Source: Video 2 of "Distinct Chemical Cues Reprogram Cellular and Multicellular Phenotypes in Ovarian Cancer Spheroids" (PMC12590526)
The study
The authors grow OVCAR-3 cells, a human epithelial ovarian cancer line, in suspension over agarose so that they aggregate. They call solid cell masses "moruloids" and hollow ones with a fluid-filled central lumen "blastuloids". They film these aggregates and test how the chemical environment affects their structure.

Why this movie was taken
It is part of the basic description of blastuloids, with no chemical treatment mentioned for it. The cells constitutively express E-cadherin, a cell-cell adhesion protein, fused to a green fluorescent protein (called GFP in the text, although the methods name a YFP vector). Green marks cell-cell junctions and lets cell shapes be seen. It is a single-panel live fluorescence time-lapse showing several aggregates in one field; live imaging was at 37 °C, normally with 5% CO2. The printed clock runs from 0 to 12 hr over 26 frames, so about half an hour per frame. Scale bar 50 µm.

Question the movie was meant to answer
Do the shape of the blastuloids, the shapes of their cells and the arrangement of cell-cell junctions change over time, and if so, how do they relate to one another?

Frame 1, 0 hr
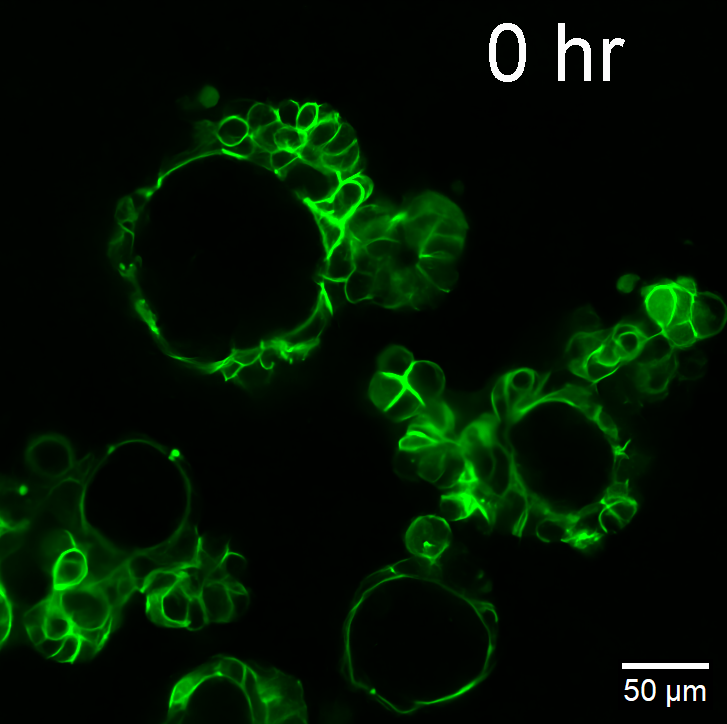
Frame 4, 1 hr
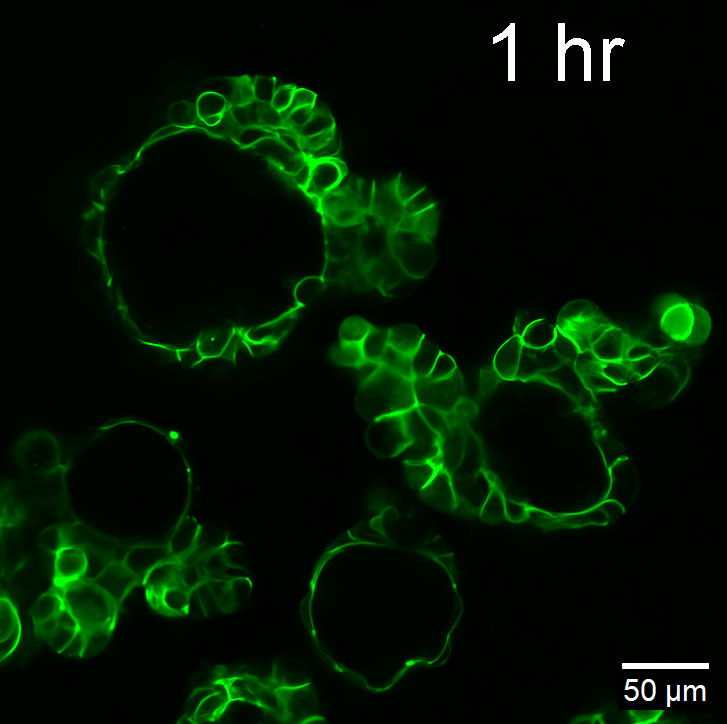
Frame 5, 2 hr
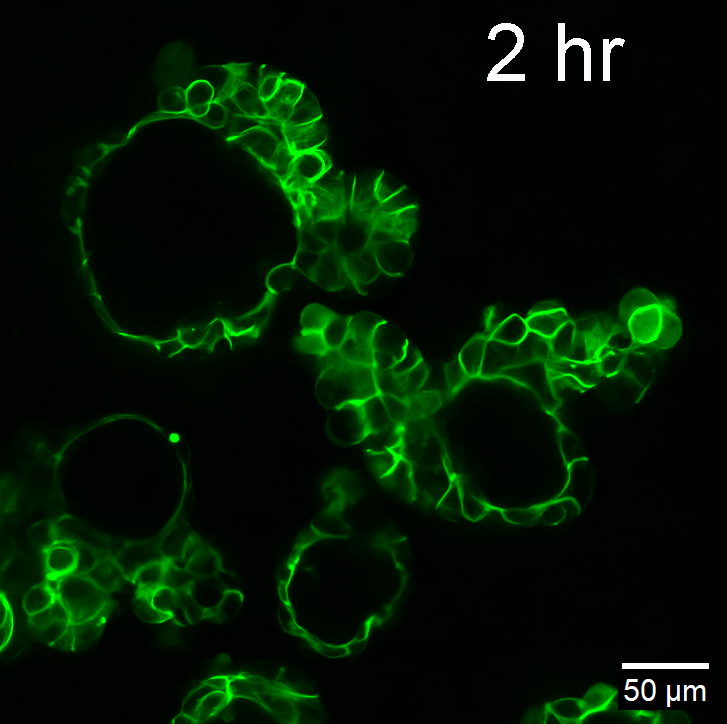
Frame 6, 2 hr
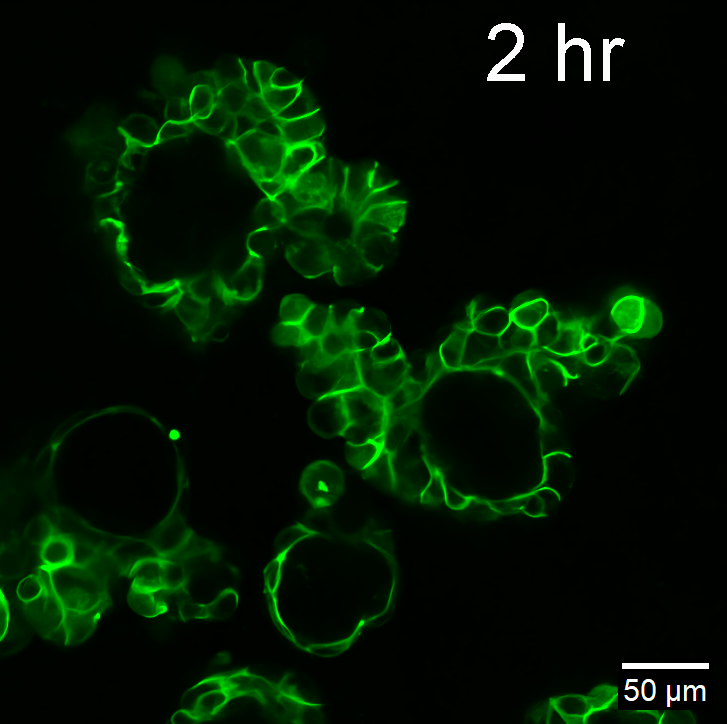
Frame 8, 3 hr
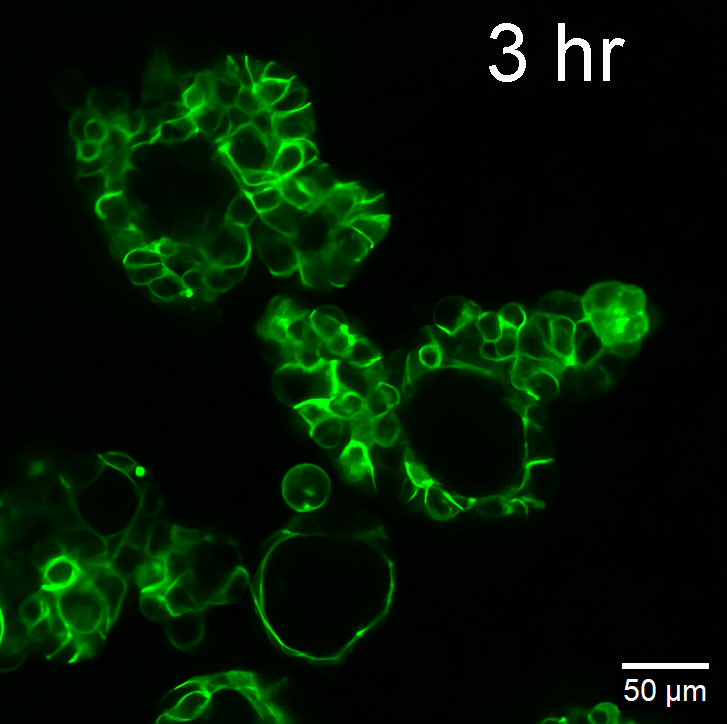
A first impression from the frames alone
Blastuloid lumens repeatedly fill slowly and collapse fast, then refill. Seen: each lumen widens over one to several hours, then loses a large part of its diameter in about half an hour to an hour. Clear drops are the thin-walled one at frames 4-5, 10-11, 13-14 and 23-24; the largest at 5-7, 16-17 and 23-26; the one beside the cell cluster at 13-14, 16-17 and 21-22; the lower-left one at 6-8 and 13-14. Established: pumped epithelial shells such as mouse blastocysts and Hydra spheroids show fill-and-release cycles. Inference: these cancer blastuloids pump fluid in, release it and reseal without outside treatment. The background does not say the lumen is dynamic.

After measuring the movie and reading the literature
Hollow cancer spheroids fill slowly, collapse fast, refill
In this movie the hollow centres of four ovarian cancer cell balls shrank 12 times, each time faster than any later regrowth, which was usually incomplete; the source paper already reports and plots this behaviour.

The hollow centres of all four spheroids traced in this movie collapse and then regrow to varying degrees. I counted 12 collapse episodes in 4 of 4 lumens, each losing 20-56% of diameter in 0.5-1.5 h. All the drops the first reader listed are among them. Collapse was faster than the regrowth that followed in 12 of 12, by a median of 5.4-fold. Because episodes were chosen as sharp drops, the fairer test uses every half-hour step: 15 of 90 are large losses and none is an equally large gain.

Measurements against the reading matter too. Regrowth of at least 12% followed 9 of 12 collapses, but only 3 of 12 came back to 90% of the earlier diameter, four being cut off by the end of tracing. Eight steps were fairly fast gains, and one lumen also shrank gradually. Three of four lumens dropped at the same step, 13-14, so a shared disturbance cannot be excluded for that event, and my earlier idea of independent timing is withdrawn.

A moving focal plane could mimic shrinkage. Walls thicken as diameters fall and cells round up, and brightfield Video 6 shows a 31% shrinkage and regrowth, though its tracing fails during a second one. Video 1 at 10-min frames shows 129 to about 30 µm in 20-30 min, then hours of regrowth. The one acid-treated lumen stayed at 66-73 µm.

What is seen is a change of diameter. The authors' fluorescein experiment shows that lumenal dye is lost during collapse. Pumping, rupture and resealing are untested: no blocker was used and no breach is visible in any of the 12 events. The paper's calcium and mild EDTA treatments left cycling unchanged, so junction strength alone is not a proven trigger, and contraction of the wall remains possible.

The finding is not new. The source paper describes a sharp collapse and recovery, plots it in Fig 1H and in 15 further traces in SI Fig 1, follows nuclei through one collapse in SI Fig 2, and cites this movie for it. Fluctuating lumens in this line were reported in 2021; sudden collapse and re-expansion is known in pancreas-derived organoids and Hydra. Left over are a rate ratio and a count of incomplete recoveries, from one slice movie. Interest is low.

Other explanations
1. Focus or position drift through a constant lumen, about 5% as the main cause. For: single slice, drifting aggregates, and 3 of 4 lumens drop at the same step 13-14. Against: wall thickness opposite to diameter, brightfield Video 6, outer diameters in SI Fig 1.
2. Active contraction of the wall squeezes fluid out, about 35%. For: cells become columnar; authors list it. Untested.
3. Shared disturbance (CO2/pH, stage) triggers some collapses, about 10%. For: coincident drop at 13-14 in three lumens, pairs also at 6-7, 16-17 and 23-24; 6 pairwise coincidences against about 4 expected by hand from the a check counts; basic pH collapses lumens. Against: drops spread over 12 different steps; step correlations for three pairs only 0.08-0.21.
4. Phototoxicity contributes, about 10%. For: incomplete recovery, falling peaks. Against: thin lumen returned to 82-84 µm; the paper's traces are brightfield.

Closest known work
PMC12590526 (source, opened): nearest; same movie, same finding, plotted, with a fluorescein test. Left as new: only a per-event rate ratio and a count of incomplete recoveries, which qualifies 'complete recovery'.
PMC8358442 (opened by passages): lumens fluctuate in size and shape in ascites, OVCAR3 and G1M2 blastuloids (Fig 2H, Videos S3-S5); no rates in the passages read.
PMC7903752 (opened by passages): pancreas-derived organoid inflates, suddenly collapses, re-expands; osmotic influx and rupture model; different tissue, in matrix.
PMC8664257 (opened by passages): Hydra spheroids inflate osmotically, rupture at a stretch threshold, deflate, repeat.

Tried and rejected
First tracing had misplaced seeds and leaks; discarded. Second pass lost the lower-left lumen in frames 3-6; re-traced in a check. Bleaching, saturation and repeated frames excluded. Focus drift and a field-wide trigger are disfavoured but not excluded, given the shared drop at 13-14. Independent timing of neighbours was claimed at first and withdrawn. Video 6 was then measured, but its trace fails at frames 10-13.

